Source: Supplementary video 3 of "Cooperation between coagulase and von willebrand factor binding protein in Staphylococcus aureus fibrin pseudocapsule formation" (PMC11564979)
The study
The authors grow early Staphylococcus aureus biofilms in medium with human plasma and test what two secreted clotting proteins, coagulase (Coa) and von Willebrand factor binding protein (vWbp), each do in turning host fibrinogen into fibrin. They compare wildtype with deletion mutants.

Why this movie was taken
It is one of a set of time-lapses of different strains, here most likely S. aureus ATCC 29213 lacking vWbp but still making Coa. Bacteria express GFP constitutively from a plasmid (shown cyan). Alexa Fluor 647-labelled fibrinogen was added to the medium (shown red) and can be incorporated into fibrin. Single-panel confocal view at 37 °C in brain heart infusion with 50 % human plasma, probably one slice of a z-stack. Imaging began 10 min after inoculation, one image every 10 min, to 160 min. No clock is printed; the scale bar length is not stated.

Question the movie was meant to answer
When and where does fibrin form relative to the bacteria in this strain, if it forms at all?

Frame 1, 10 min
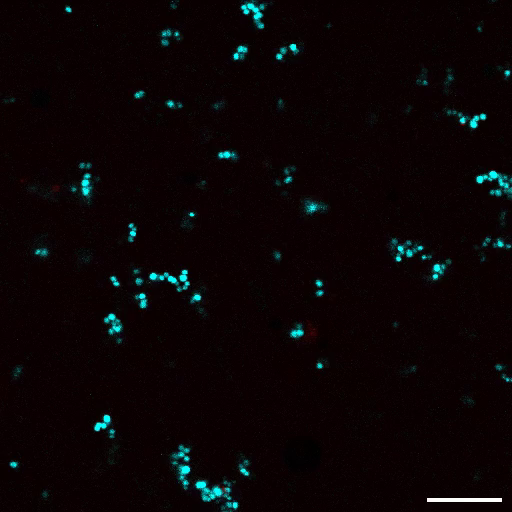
Staphylococcus aureus is settling into a plasma-rich medium that holds everything needed for clotting except an activator. Soluble fibrinogen and prothrombin come from the plasma, and the bacteria can supply the trigger. From other work, secreted Coa and vWbp each bind prothrombin and switch it on without cutting it; the complex, staphylothrombin, then cleaves fibrinogen into fibrin, which can shield cells and scaffold a biofilm. If this is the vWbp mutant, any bacterially driven fibrin should depend on Coa, so where it appears may show whether Coa acts close to its producers or at a distance.

At 10 min the GFP-expressing cocci are sparse: singles, pairs, short chains and loose clusters of perhaps a dozen or so cells, some blurred because they lie outside the focal plane or are still moving. These groups probably reflect incomplete separation after division or clumps carried over from the inoculum, although fibrinogen bridging by surface adhesins such as ClfA could contribute. Labelled fibrinogen is dim and nearly even, as expected for soluble protein, with no fibres or shells around cells. A few faint fibrinogen patches, one beside a small cluster, could be early deposits or aggregates in the medium. Clotting has therefore not visibly begun, probably because too little Coa has accumulated.

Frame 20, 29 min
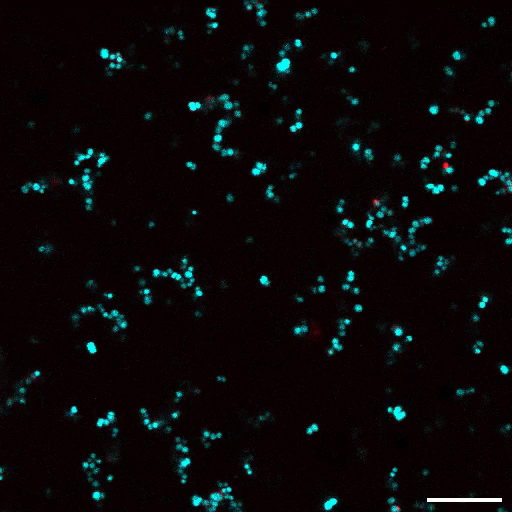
The bacterial population at this plane is growing mainly by settling. Many separate pairs and clusters appear where there were no cells before, too many and too scattered to come from one round of division in about 20 min. Cocci that landed earlier, such as the curved chain left of centre, largely hold their place, so they are probably attached. Newcomers have landed beside some of these groups, making looser, larger assemblies; division may add a few cells.

Labelled fibrinogen now forms a few compact, cell-sized bright spots against cocci in two clusters, with faint haze among other groups. These could be the first local fibrin made by Coa-activated prothrombin, but fibrinogen captured by surface adhesins or aggregates that arrived with the cells would look similar. Most cells remain bare, no fibres have formed and the medium stays evenly dim, so there is no general clotting. The earlier patch beside a small cluster has neither spread nor clearly brightened, which favours an inert aggregate over active deposition.

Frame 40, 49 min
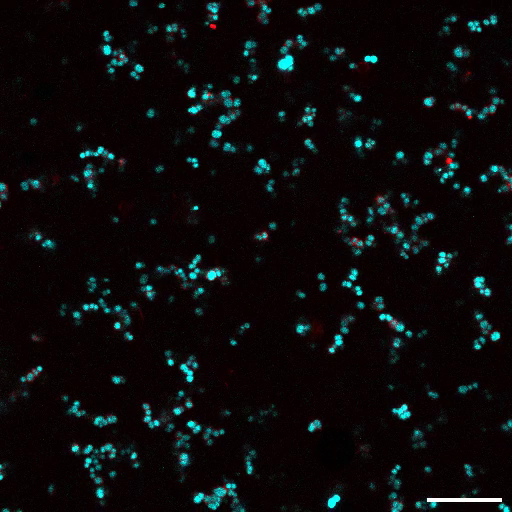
The bacteria are beginning to gather fibrinogen at their own surfaces while the medium stays unclotted. Labelled fibrinogen now traces faint, patchy deposits against and between cocci in many groups, most clearly in the large right-hand cluster and the curved chain near it, with most of the increase in the last 10 min. This cell-bound pattern fits Coa activating prothrombin close to its producers. Surface adhesins capturing uncleaved fibrinogen could look similar, but the companion movie that matches the Coa-deficient strain shows no such enrichment at the same age, so passive capture is the weaker explanation. The wildtype-like and Coa-deficient companions already have dense fibrinogen puncta in the medium at 50 min, whereas this strain has almost none, as expected if vWbp drives early clotting at a distance, although fewer bacteria here could also delay it. The deposits are uneven and many cells remain bare. Apart from one short, faint thread in the medium beside the centre-left group, no fibres are visible, so fibrin is not yet established.

The brightest spot in the right-hand group persists without spreading, while the one in the large cluster has given way to softer haze; such compact spots are therefore poor evidence of growing fibrin.

Groups are filling in, as some cells become doublets or small packets, probably by division, while new clumps keep arriving. A few bright pairs have vanished from their earlier sites, so attachment remains partly reversible.

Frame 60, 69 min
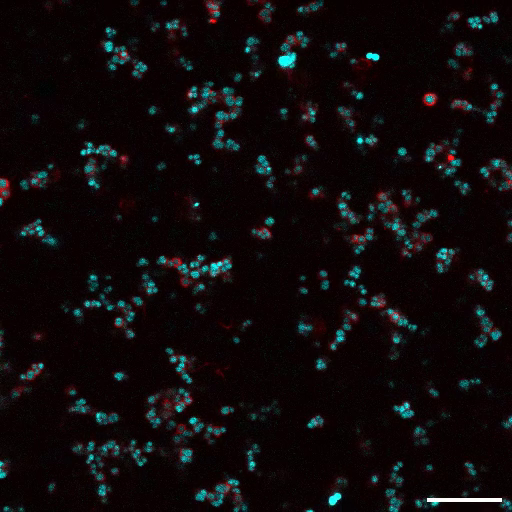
The bacteria are now coating themselves with fibrinogen-derived material, and the coat strengthens through the interval. Labelled fibrinogen outlines individual cocci in many groups; one compact clump at upper right goes from bare to fully ringed, and a ring of cells at lower left has gathered patchy deposits in its middle. Adhesins meeting abundant fibrinogen should bind it early, so this delayed rise favours local fibrin formation as secreted Coa accumulates. The companion movie matching the Coa-deficient strain supports this, because its cells, older by the same time, gain no coat. Coa can itself bind fibrinogen (PMC6476931), so some of the coat could still be uncleaved protein held by Coa. Coating is uneven: several strongly GFP-positive pairs stay bare.

A few more short, thin threads also lie in open medium near the centre-left groups, probably the first fibrin strands away from cells, though plasma strands drifting in could look similar. The medium has not clotted.

Most groups hold position and become more tightly packed, consistent with division of attached cells.

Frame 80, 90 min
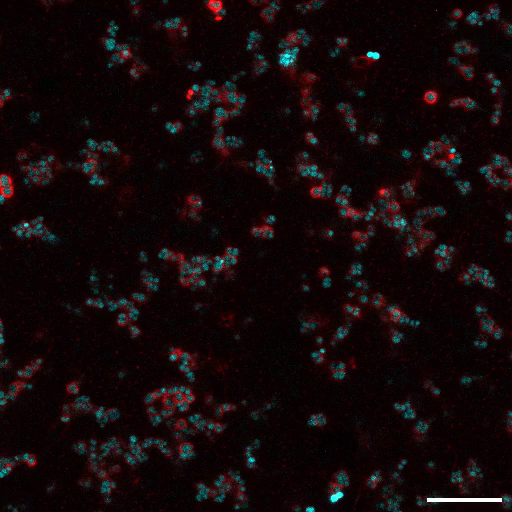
The bacteria are thickening their fibrinogen-derived coats, and neighbouring groups now appear linked through them. The coat strengthens over both halves of the interval, slightly more in the first. Labelled fibrinogen outlines cells in most groups and fills the middle of the lower-left ring. Hazy bridges appear below the S-shaped chain and beneath the bright upper clump at 90 min, although a focus shift at that time may have brought existing material into view. This continued build-up, still concentrated at cells, fits fibrin made near its producers by accumulating Coa. Coa activity at the cell surface has a precedent: in collagen gels with fibrinogen, Coa is found at the pseudocapsule around microcolonies (PMC3257306). The medium between groups shows only faint speckle, so no bulk clot has formed.

The short threads suggested as first fibrin strands have become diffuse, while a new faint, straight thread appears nearby, so they remain weak evidence of fibre growth.

Clusters gain small, tightly packed cocci while GFP per cell dims. Division can dilute GFP, but the sharp drop at 90 min is largely a change of plane, because some cells dim far more than others. The very bright upper-right pair neither divides nor acquires a coat, so it may be metabolically inactive.

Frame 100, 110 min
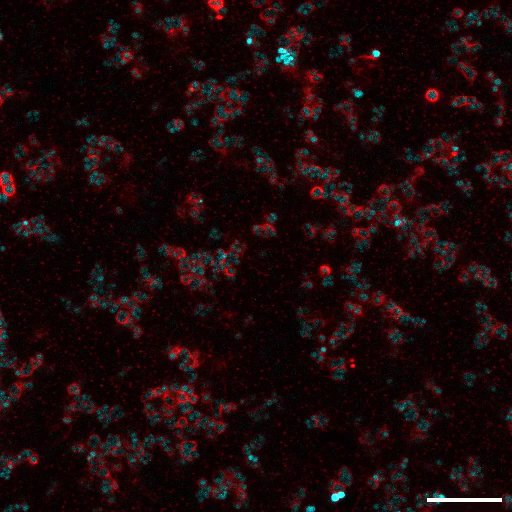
The bacteria are extending their fibrinogen-derived coats into a shared material that wraps whole groups, and fibrinogen-derived material is now also building up in the medium between them. Labelled fibrinogen rings more individual cocci, especially in the lower-left group and along the right-hand chains, where neighbouring coats merge. This sustained build-up at cells still favours Coa-driven fibrin near its producers.

Away from cells, fine fibrinogen puncta, still sparse at 90 min, become about three times as dense by 110 min, with a few very faint threads. They may be early fibrin aggregates or thin fibres cut in cross-section, as if Coa-prothrombin complexes were acting beyond the cell surface. Inert fibrinogen on the glass is a less likely source: similar puncta fill the medium by about 50 min in the wildtype-like and Coa-deficient companions, so their timing seems to follow the strain or bacterial density. The late rise here fits earlier work in which the outer fibrin meshwork depended on vWbp (PMC3257306). The puncta remain separate, so there is no continuous bulk clot.

Groups expand and crowd as GFP per cell dims further, consistent with division. One cell of the bright, uncoated upper-right pair has gone from the plane, so attachment is still reversible.

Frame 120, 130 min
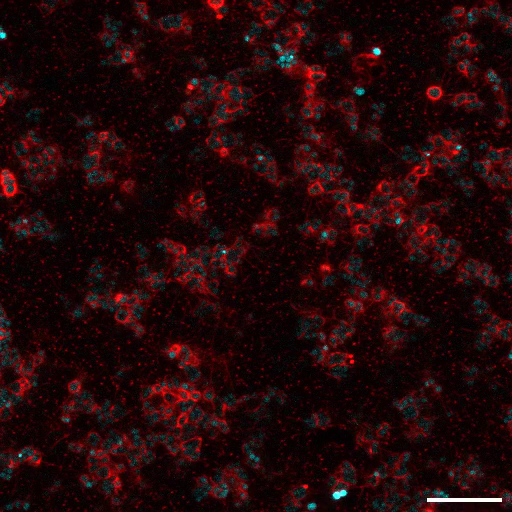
The bacteria are now joining their fibrinogen-derived coats into a network, and fine fibres run out from it into the medium. The change is clear by 120 min and stronger by 130 min. At right, a short stub between two groups becomes a continuous zigzag strand, and many coats now enclose whole packets of cocci. Several rings have become angular, perhaps because dividing cells push from inside or fibres pull from outside.

Thin, straight threads fan out from the centre-left group and above the lower-left one. Adhesins capturing uncleaved fibrinogen would not readily make threads across cell-free space, so these make fibrin considerably more likely. Their origin at groups suggests Coa-driven clotting spreads outward from its producers, although a small focus shift at 120 min could have revealed threads that already existed. The scattered puncta also brighten and multiply; some are probably fibres crossing the plane. Dark gaps persist, so the clot is still concentrated around cells.

GFP per cell keeps falling, as division, bleaching or focus drift would produce.

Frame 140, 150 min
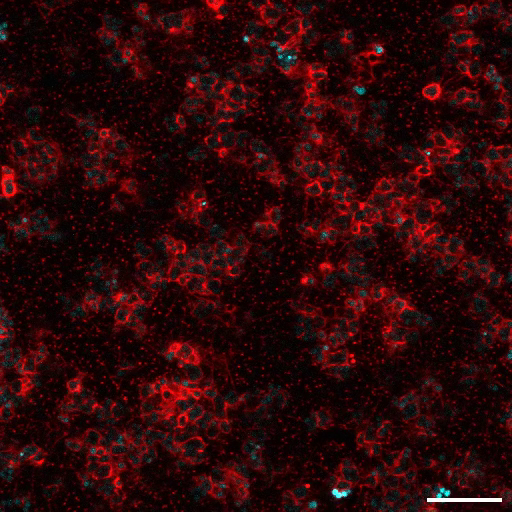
The bacteria are consolidating their coats into a honeycomb-like mesh whose compartments hold packets of cocci. Labelled fibrinogen strengthens at 140 min and again at 150 min, most clearly along the right-hand chains and in the lower-left group, where neighbouring coats now share walls. Continued growth at existing coats fits Coa-driven fibrin made near its producers, with trapped daughter cells dividing inside. The isolated ringed clump at upper right widens by roughly a sixth and becomes more angular; with no neighbours pressing on it, division from within is a likely cause, although fine threads around it could also pull.

Between groups, puncta brighten but stay separate, and threads remain sparse. The medium therefore has no continuous clot in this plane.

GFP keeps dimming in most cells, but a bright pair near the bottom, which has no ring of its own, resolves into a row of about four smaller cocci by 140 min. The row occupies nearly the same footprint as the pair, so division is likelier than new arrivals. Being bright and uncoated therefore need not mean inactive, which weakens my suggestion at 90 min.

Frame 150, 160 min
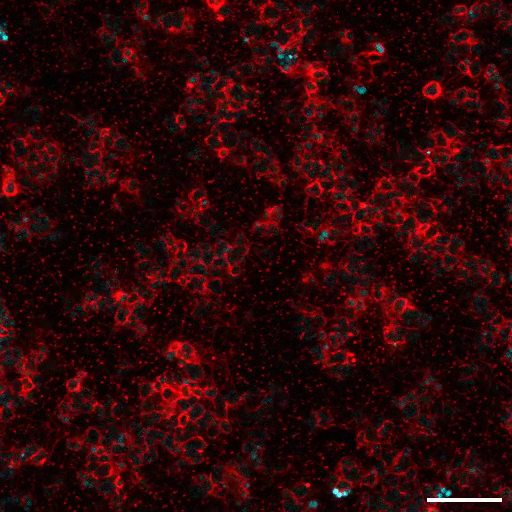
The bacteria end the movie largely held in the mesh they have built, and it is now changing by local remodelling more than by growth. Labelled fibrinogen still marks the same right-hand chains and lower-left group. In the upper central column, hazy coating resolves into more small compartments around cells and one flattened coat opens up, as division inside or a slight focus shift could produce. The isolated upper-right clump hardly widens further.

Losses accompany these gains: two compact deposits near the centre fade, and a bright GFP spot left of centre disappears. Movement out of the plane is likelier than fibrin breakdown in 10 min.

Puncta in the medium no longer brighten and look slightly dimmer, so they give no sign of progressing bulk clotting; the wildtype-like companion dims in the same way, so focus may contribute. In this plane, cell-associated coating came first, by about 50–70 min, and likely fibrin threads between groups followed by 130 min. The companion matching the Coa-deficient strain shows the opposite, puncta throughout the medium and no coats. Together they support Coa making fibrin mainly near its producers, while some fibrinogen bound without cleavage may remain in the coats.

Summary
*Staphylococcus aureus* can make fibrin from host plasma: secreted Coa activates prothrombin without cutting it, and the complex cleaves fibrinogen (known from other work). Here the bacteria settled first as sparse, bare cocci and small groups (10–29 min), with labelled fibrinogen almost evenly dim. Patchy fibrinogen gathered between cells by 49 min, outlined individual cocci in many groups by 69 min and appeared to link neighbouring groups by 90 min. This delay fits Coa accumulating near its producers. Meanwhile groups expanded and GFP per cell dimmed. Division probably contributed, but from 50 to 150 min GFP fell about 5.5-fold while visible cells rose only about 2.7-fold; focus shifts, most clearly at 90 min, and probably bleaching or weaker expression added to it. Puncta between groups appeared at 80–90 min and were dense by 110 min. By 130 min coats had merged and thin threads ran into cell-free medium, making fibrin likely. By 150 min a honeycomb-like mesh held packets of cocci; at 160 min it was remodelling more than growing. A population that arrived bare thus ended largely enclosed, which in other work can shield cells and scaffold biofilm.

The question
Largely answered. Fibrinogen-derived material appears first at bacterial surfaces: faint at 49 min, clear coats at 69–90 min. Likely fibrin threads beyond the cells are convincing by 120–130 min, and the mesh at 150–160 min remains centred on bacterial groups, with no continuous clot in this plane. The companion movies sharpen this. One, matching the Coa-deficient strain, fills the medium with puncta by 50 min but never forms coats; the other, matching wildtype, has both. This movie has coats and late, sparser puncta, so it is most likely the vWbp mutant: Coa makes the cell-bound coat, and vWbp the early fibrin in the medium. Earlier work in collagen gels found a similar split, with Coa involved in the pseudocapsule and vWbp needed for the outer meshwork (PMC3257306). Limits: one movie per strain, fewer or dimmer bacteria here, strains identified by file order and appearance, and no double mutant. Labelled fibrinogen cannot separate fibrin from uncleaved fibrinogen, which Coa also binds (PMC6476931). One plane could miss clotting elsewhere.

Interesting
1. Coats become multicellular compartments. The isolated upper-right ring keeps its size from 70 to 120 min, then widens by about 40 % and turns angular by 150–160 min. Daughters may divide inside an inherited, stretchable shell. Moderately confident; test by tracking divisions in 3D, with a division inhibitor added after coating.

2. Some GFP-bright cells stay bare. The bottom pair remains a pair until 130 min, then becomes a row of about four in nearly the same footprint by 140 min, without a clear ring of its own. It may have left lag late, keeping undiluted GFP and exposing few adhesins or making little Coa. Moderate confidence for division, low for the cause; test with a *coa* promoter reporter, adhesin staining and lineage tracking.

3. Fibrinogen forms loops without obvious GFP cells. A faint patch beside the upper-right pair at 49 min is a hollow loop by 70 min and several loops by 130–160 min. These could coat plasma debris, GFP-negative bacteria or cells just out of plane. Low confidence; test with DNA and membrane stains, full z-stacks and filtered plasma.

